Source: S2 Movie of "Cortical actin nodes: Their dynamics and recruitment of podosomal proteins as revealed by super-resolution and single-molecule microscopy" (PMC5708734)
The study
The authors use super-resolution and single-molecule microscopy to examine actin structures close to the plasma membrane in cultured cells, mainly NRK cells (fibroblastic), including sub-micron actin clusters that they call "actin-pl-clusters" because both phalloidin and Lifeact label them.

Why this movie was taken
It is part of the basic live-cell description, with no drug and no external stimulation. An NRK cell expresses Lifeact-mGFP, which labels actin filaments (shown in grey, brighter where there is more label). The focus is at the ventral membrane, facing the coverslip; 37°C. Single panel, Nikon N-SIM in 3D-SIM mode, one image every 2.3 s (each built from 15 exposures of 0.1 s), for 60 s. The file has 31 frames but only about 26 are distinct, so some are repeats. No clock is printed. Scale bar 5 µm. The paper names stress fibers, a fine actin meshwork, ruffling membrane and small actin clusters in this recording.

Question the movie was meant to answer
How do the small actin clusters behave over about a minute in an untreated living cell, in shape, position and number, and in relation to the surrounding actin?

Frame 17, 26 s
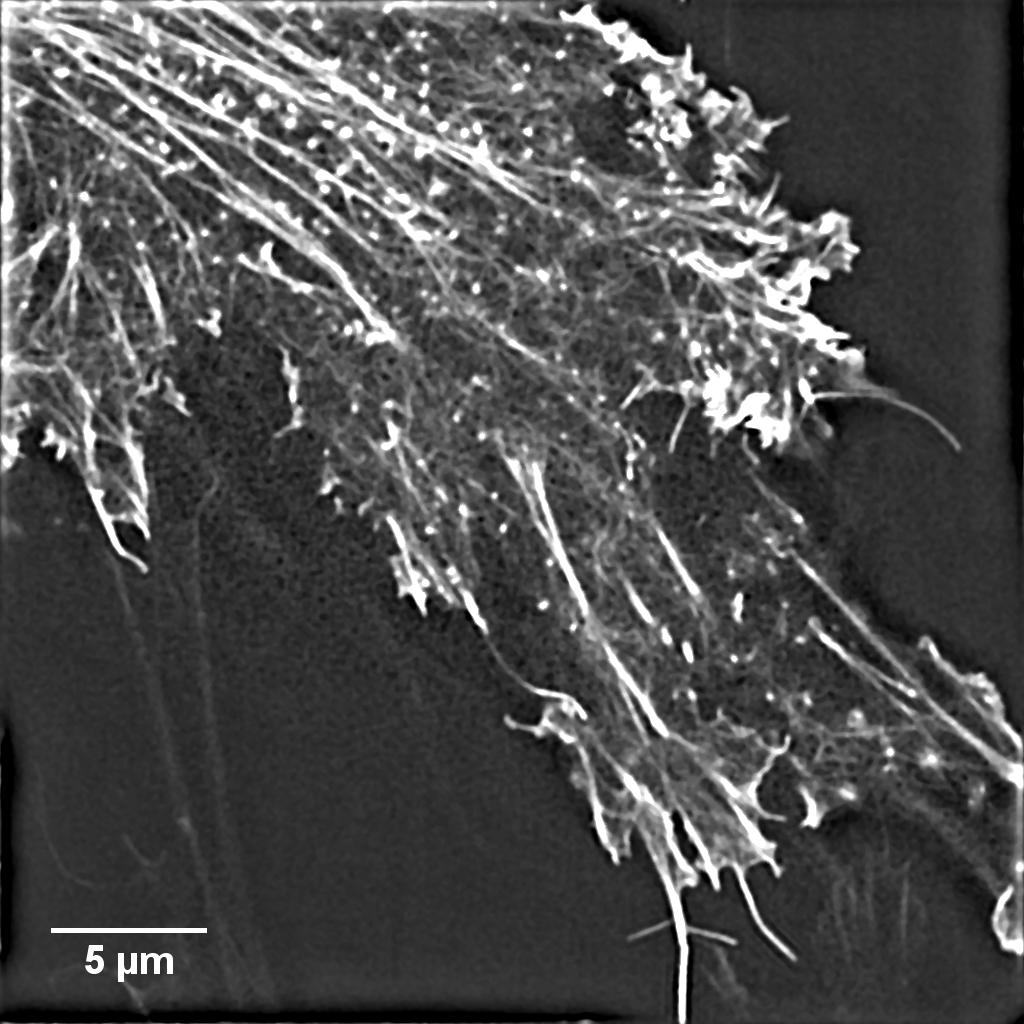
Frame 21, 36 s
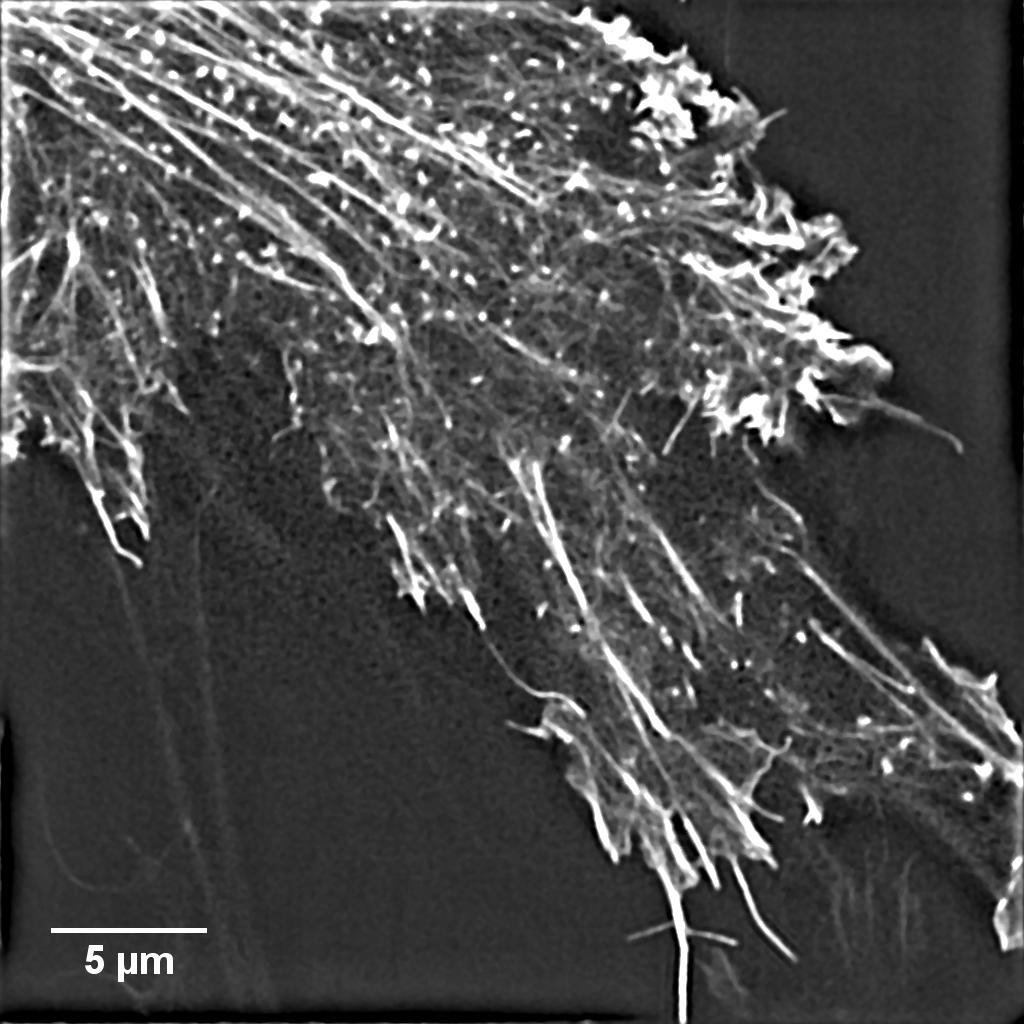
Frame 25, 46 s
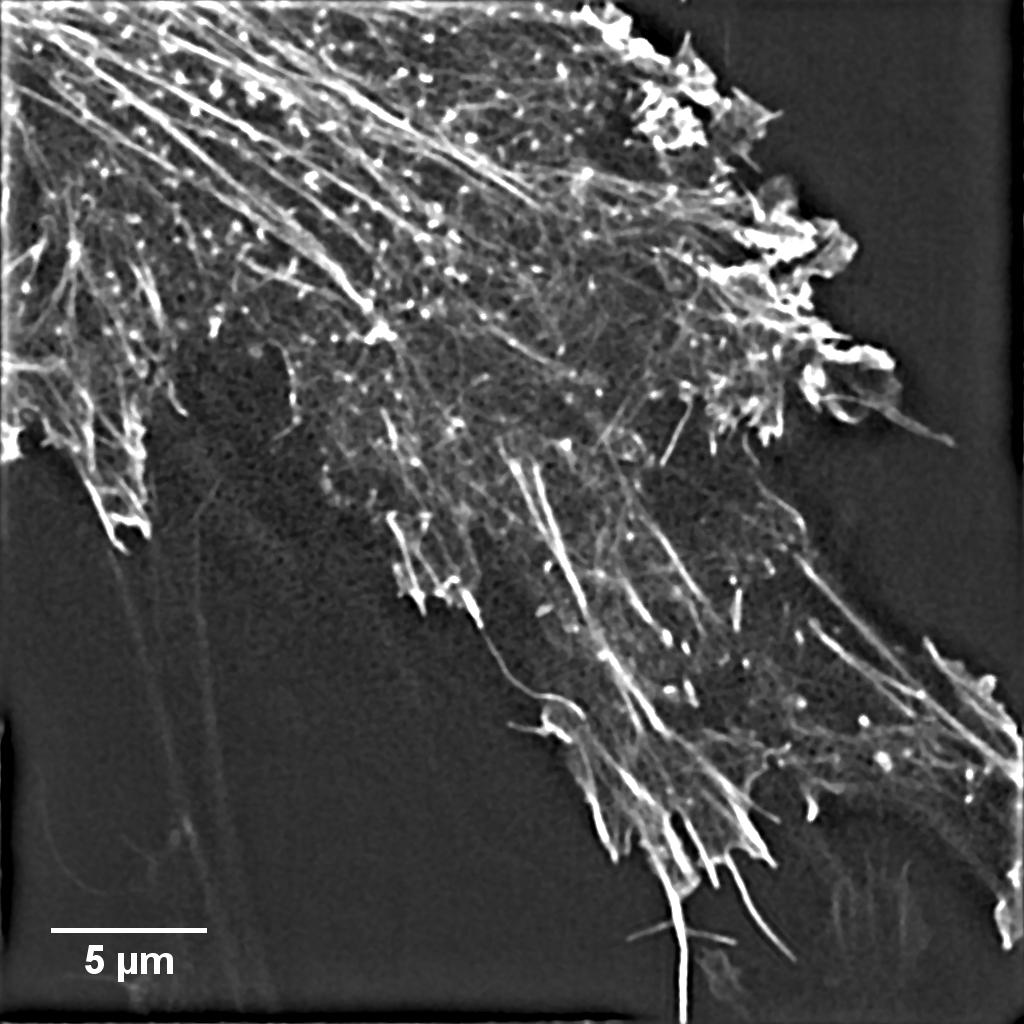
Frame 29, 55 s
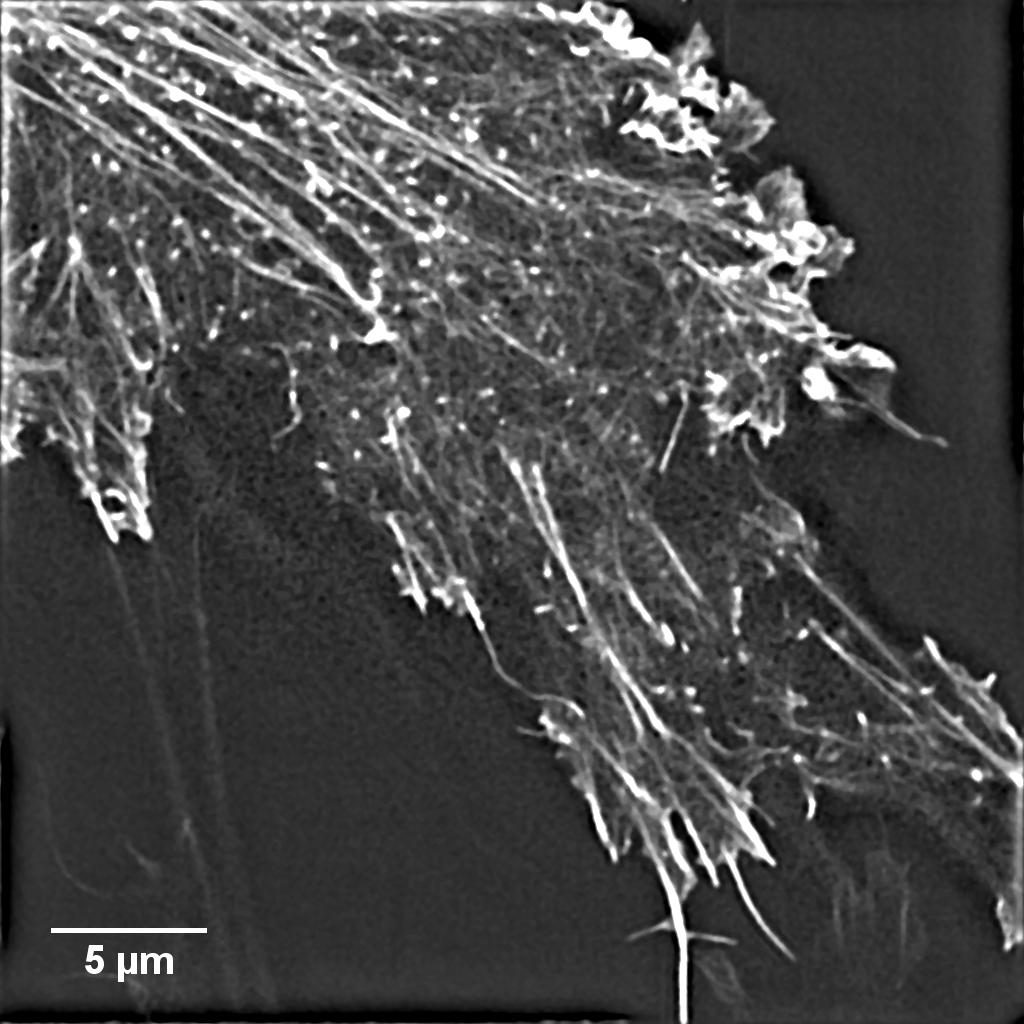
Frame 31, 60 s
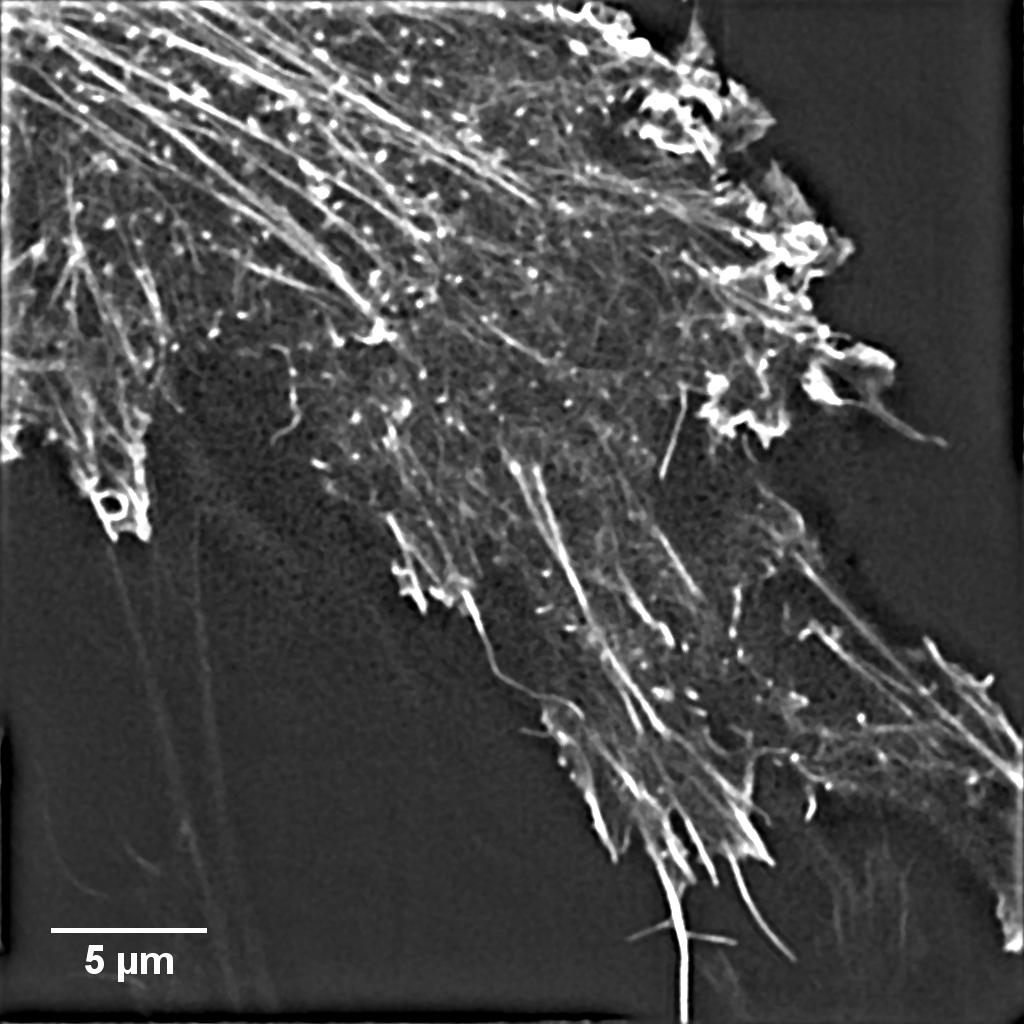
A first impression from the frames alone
An actin dot beside a withdrawing process opens into an arc and then a closed ring about 1 µm wide. Seen: a dot at 48 s lengthens to an arc at 50-55 s and closes by 60 s, with the process shaft forming one side. The process has already lost its curled end and keeps shortening. Known: actin rings of this size occur at small circular ruffles, macropinocytic cups, podosome-like structures and around large vesicles. Inference: membrane slackened by the withdrawing process may be gathered into a cup, so retraction and local uptake could be linked. It happens once and the movie ends as the ring closes, so the outcome is unknown.

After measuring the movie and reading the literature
Two actin bars join into a small ring
In one event at the edge of one cell, two short actin bars beside a withdrawing process joined into a closed ring under 1 µm wide, and two similar rings seen in another movie away from any obvious withdrawal mean that a link to withdrawal is untested and so far unsupported.

First, what could not be tested: there is no depth series, membrane or fluid marker, nothing after 60 s, and no count of rings at withdrawing versus still edges. The cause of this ring is therefore untested, and everything below rests on one ring, at one process, in one cell.

The ring is real. Near the tip of the left lobe, beside a process that has lost its curled end, actin surrounds a small dark spot. Every direction from its centre meets a bright wall only in the last frame, when the ring is 0.85 µm across. Closure did not rise steadily: a fainter enclosure reached 0.48 at 46 s, loosened to 0.15 at 53 s, then closed to 0.69 at 60 s.

The account of its formation needs correcting. The lower wall is a crossbar brightening from 36 s; the upper wall is a second bar that becomes a bright dot at 48 s and bends into an arc; the process shaft is the left side; the right side fills last. The process lost length at about 4 µm/min between 36 and 50 s, while the bars assembled, but only about 0.6 µm/min while the ring closed.

The proposed link, membrane slackened by withdrawal gathered into a cup, is not supported. An earlier loss of about 1 µm was followed by a crossbar that faded. In movie S1, two rings of about 0.9-1.0 µm form away from any obvious withdrawing process and reopen within seconds; they were chosen by eye from six candidates. The hole is darker than empty coverslip, so its blackness is not evidence of a fluid-filled space.

The likeliest explanation (0.5) is behaviour that the paper describes: actin clusters elongate, merge and grow from existing actin. One row of its Fig 4, from this movie, passes through a ring-like stage during a merger. Against this, I confirmed no comparable closed ring in this cell's interior, only arcs and mergers, and the ring narrowed as it closed, as a cup would. A small macropinocytic cup (0.25) or a gap enclosed by edge crossbars (0.2) remains possible.

Sub-micron cortical actin rings are known in HeLa (PMC5316839), and enclosures made by meeting protrusions are known from macropinocytosis (PMC8355319). What is left as new is one ring built against one process, which the passages and figures I saw do not describe. Interest is low.

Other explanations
(a) Small ruffle or macropinocytic cup in section: 0.25. For: size, continuous bright wall, narrowing from 0.96 to 0.85 µm, ruffling elsewhere in the cell, with one enclosed dark hole at x783,y272, frames 26-31. Against: two opposed bars plus a straight shaft rather than one expanding cup. Untested: no z, membrane or fluid marker.
(b) Veil or crossbars between two prongs enclosing a gap in a thin sheet: 0.2. For: the bay between process and right prong is bridged by successive crossbars from frame 12; a faint web fills below the ring; the near-enclosure at frame 25. Against: faint signal (40-56 grey, against 47 outside) over the future hole at frames 6-25 cannot show whether a sheet was there, so a hole is not shown.
(c) Curled or crossed filopodium: 0.03. The curled end lies below the elbow and is gone before the ring.
(d) Pure SIM artefact: 0.02. The walls appear at different times and persist; only hole darkness is suspect.
(e) First reader's link, membrane slackened by withdrawal gathered into a cup: about 0.05, inside (a). For: length loss of about 4 µm/min just before. Against: nearly stopped at closure; an earlier loss (3.9 to 2.9 µm by 17 s) was followed by a crossbar that faded; 2 rings in S1 without obvious withdrawal. One event cannot establish or exclude coupling.

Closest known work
Nearest opened: PMC5708734 (source): same movie; clusters elongate, merge and extend from existing actin. Left over: one ring at one process, not described there.
PMC5316839 (opened): ring-like cortical actin 'vortices', 500±50 nm, in adhering HeLa, with Arp2/3 involvement. Same: sub-micron actin rings imaged with Lifeact at the adherent cortex. Differs: constant diameter, not connected to surrounding actin, some rotation; here 0.85 µm, narrowing, attached to a bundle.
PMC8355319 (opened): macropinosomes in macrophages, about 88% by ruffle-edge collision; discusses filopodial tent poles. Same: protrusions meeting to enclose a space. Differs: 3D, membrane and PI3K markers.
PMC8185649 (opened): WAVE complex at saddle curvature and closure of transcellular holes; bears on rival (b), no such hole shown here.
PMC7616836, PMC7614961, PMC5154761 (openings only): actin rings of macropinocytic cups in Dictyostelium.
One search for endocytosis triggered by filopodial withdrawal returned no matching paper; that does not show absence.

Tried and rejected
Repeated frames: only the 5 leading blanks. Drift: right prong tip steady from frame 12. Detector control: at a looser threshold it returns many dark gaps between stress fibres, in ruffles and in the mesh, so it does not pick out rings by itself and gives no usable ring rate. S1 candidates (564,99) and (101,376) rejected as dark gaps with a clump at one side, (627,918) as a thin filament loop, (650,152) as a gap between fibres. Hole darkness as evidence of a fluid-filled cup: rejected, below outside background. Scale: the Fig 2B bar appears inconsistent with the movie bar (estimate by eye); I used the movie bar, which agrees with Methods.

